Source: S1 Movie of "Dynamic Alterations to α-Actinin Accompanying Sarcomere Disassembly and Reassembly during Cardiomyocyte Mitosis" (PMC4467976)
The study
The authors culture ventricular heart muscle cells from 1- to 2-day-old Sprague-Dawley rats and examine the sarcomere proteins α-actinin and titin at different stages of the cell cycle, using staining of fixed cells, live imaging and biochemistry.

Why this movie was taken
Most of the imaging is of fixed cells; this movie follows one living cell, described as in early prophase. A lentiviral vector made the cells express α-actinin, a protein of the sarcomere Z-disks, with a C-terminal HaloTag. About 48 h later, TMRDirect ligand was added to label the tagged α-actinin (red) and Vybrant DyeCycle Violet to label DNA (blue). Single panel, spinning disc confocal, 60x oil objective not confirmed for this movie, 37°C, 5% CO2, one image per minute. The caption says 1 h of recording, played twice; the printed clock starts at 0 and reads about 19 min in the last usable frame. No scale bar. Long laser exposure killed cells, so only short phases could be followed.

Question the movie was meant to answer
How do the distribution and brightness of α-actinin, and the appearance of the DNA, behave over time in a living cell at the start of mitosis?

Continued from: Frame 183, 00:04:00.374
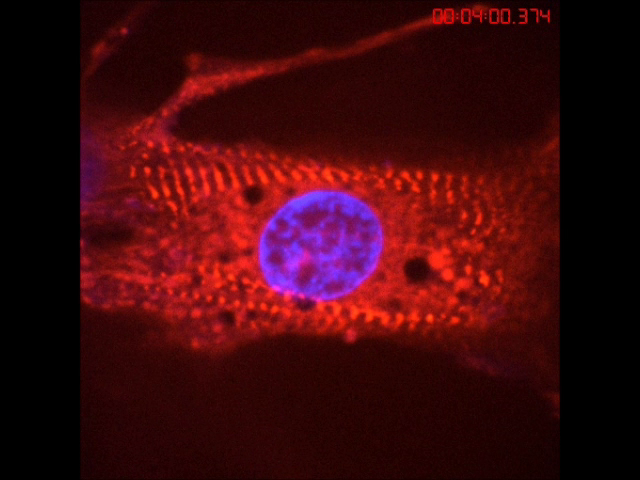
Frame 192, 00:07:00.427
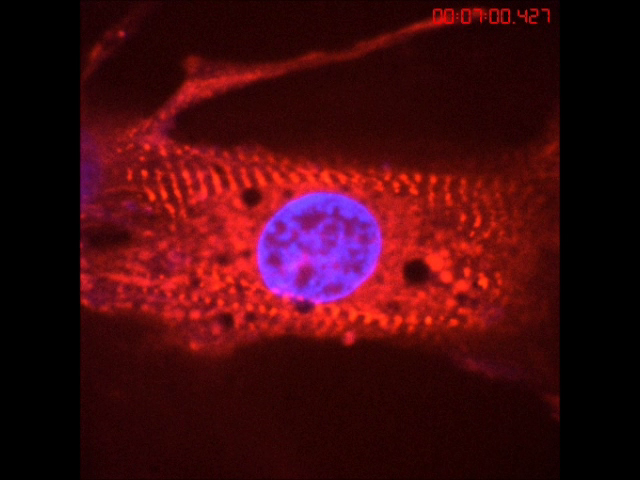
The cardiomyocyte, in replay, keeps its sarcomeres assembled from four to seven minutes, with at most a modest loss of Z-disk contrast. The bands along the upper flank hold their spacing and most of their length, thinning only slightly, while dots beneath the nucleus blend further into the soluble α-actinin. The blending is gradual and no band breaks or disappears. A rising soluble signal around intact Z-disks could suffice, and the long process outside the cell dims slightly too, so some focus drift is likely; slow exchange remains possible. The nucleus and vacuole-like bodies drift together throughout, so the field is moving rather than the cell contracting.

The DNA signal climbs throughout the nucleus, most clearly by five and six minutes, and fills the spaces between clumps without moving the larger gaps. Continued dye uptake approaching saturation fits this better than condensation, but could also hide fine chromatin threads. Nuclear size and the smooth boundary against α-actinin are unchanged, so the envelope still appears intact.

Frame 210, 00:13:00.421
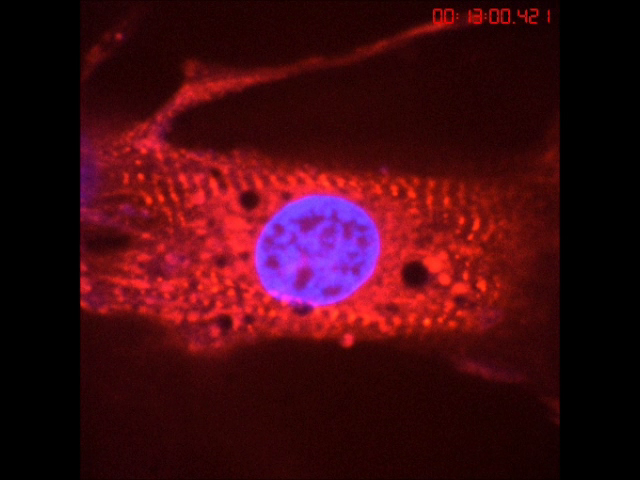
The cardiomyocyte, in replay, loses Z-disk contrast from seven to thirteen minutes, but probably without dismantling its sarcomeres. The bands along the upper flank near the less ordered end thin slowly until twelve minutes, then fade to short, faint segments in one minute; those toward the opposite end dim much less. Surviving Z-disks keep their spacing, so the myofibrils neither shorten nor collapse. α-Actinin leaving a retained Z-disk scaffold could contribute to the slow phase, but the soluble signal has stopped rising, so it offers no sign of release.

In the final step, lengthwise α-actinin streaks at the less ordered end become slightly clearer and the long process beyond the upper flank dims, as it has throughout this interval in step with the bands. The process beyond the lower flank does not dim, so general bleaching is a poor explanation. A shift in optical section therefore probably accounts for much of the fading along the upper flank, with local unloading still possible.

The DNA signal stays near saturation around the same gaps, without resolved chromosomes. The smooth nucleus still holds back α-actinin, so its envelope appears intact and mitosis has not visibly advanced.

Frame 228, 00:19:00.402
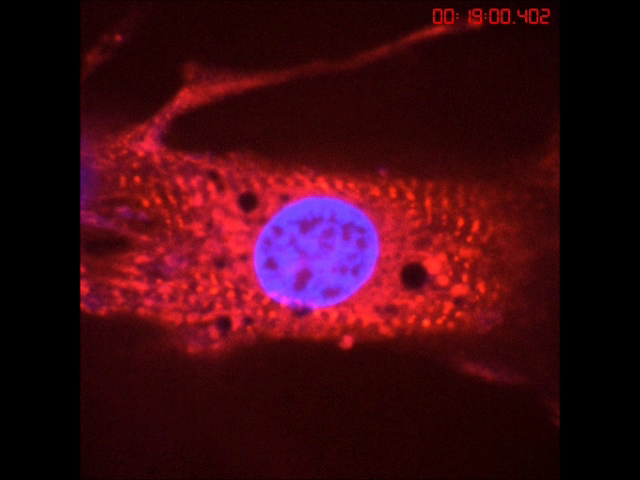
The cardiomyocyte, in replay, thins the remaining Z-disk pattern beside the nucleus only gradually from 13 to 19 minutes, without breaking its sarcomeres apart. Along the upper flank toward the less ordered end, α-actinin bands soften into faint bars and dots, losing about a fifth of their strength. They dip at 18 minutes and partly recover at 19, and many can still be followed at their earlier spacing. Toward the opposite end the short rows stay in register but weaken by a similar fraction.

Some α-actinin may be leaving a retained Z-disk scaffold. However, the long process beyond the upper flank dims over the same minutes and also dips at 18, so focus drift probably contributes. The nucleus and vacuole-like bodies drift slowly together, and nothing suggests contraction.

The DNA-poor gaps shrink slightly in place as the dye signal stays near saturation, which would hide fine threads. No chromosomes are resolved, and the smooth nucleus still holds back α-actinin, so mitosis has not visibly advanced.

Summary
In this newborn rat cardiomyocyte, α-actinin crosslinks actin at Z-disks, keeping sarcomeres in register beside the nucleus. At 0–2 min, tagged α-actinin forms broad, evenly spaced Z-disks along both flanks, above a weaker diffuse pool. The diffuse signal about doubles in the first 7 min, levels off and, from about 20 min, slowly falls. Z-disks lose contrast meanwhile, most at the end with the broadest bands. By 19 min many are faint bars or dots, but surviving rows keep their spacing, so the myofibrils neither contract nor collapse. A sudden drop at 20 min affects both ends and a process outside the cell, so it is mostly focus. Later frames show mostly small clusters and short rows. Ordered rows reappear within one minute at 49–50 min, to their 29-min strength, and fade at 51, too fast for likely rebuilding. The DNA signal rises until most of the nucleus is too bright to show texture by 29–50 min, around gaps that largely keep their places. No separate chromosomes form, and the smooth nucleus holds back α-actinin throughout. The movie then replays; its second pass is not new behaviour.

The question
The movie answers this partly. α-Actinin changes from prominent, registered Z-disks (0 and 1 min) to weaker bars and dots in a brighter diffuse pool (13 and 19 min). Gradual, uneven Z-disk unloading before any visible nuclear breakdown would fit, but it is not demonstrated. The diffuse rise comes early, together with the DNA dye signal, which suggests ligand and dye still binding or a detection change. The band fading follows, minute by minute, the dimming of a separate process, which suggests focus drift. The rows at 50 min show that sarcomere order persists at one end. DNA becomes brighter, but its texture is present at 1 min and stands out no more at 51–52 min, when signal drops enough to read it, so the frames give no evidence of condensation. Without resolved chromosomes or envelope breakdown, the movie neither confirms early prophase nor shows progress beyond it. In human stem-cell-derived cardiomyocytes, sarcomere breakdown was mainly seen from metaphase to telophase (PMC8880351), stages this cell does not visibly reach.

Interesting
1. Z-disk banding falls by about half at the end with the broadest bands but by about a third at the opposite end (1 to 19 min). Stability may differ between myofibrils, through local kinases, proteases or tension. Confidence is low, because a tilted cell in a drifting section could do this; z-stacks with local photobleaching recovery of α-actinin would test it.

2. Rounded α-actinin-rich bodies sit beside the large vacuole-like body from 1 min, vanish at 47 and are back at 50 min, without sarcomeric spacing. They could be overexpression aggregates, degradative compartments or trapped ligand. Their presence is clear and their disappearance probably depth, but their identity is a guess; lysosome and ubiquitin markers, ligand-only controls and endogenous α-actinin staining would separate these.

3. The tip of the long process beyond the upper flank swings toward the cell by about a third of a nuclear length between 32 and 56 min, faster after 50. Its middle is dim at 50 min but continuous at 55, so it has not broken. It may be losing adhesion or being pulled by tension, or responding to light damage. Confidence in the movement is moderate and in the cause low; membrane and adhesion labelling, z-stacks and a reduced-light control would help.

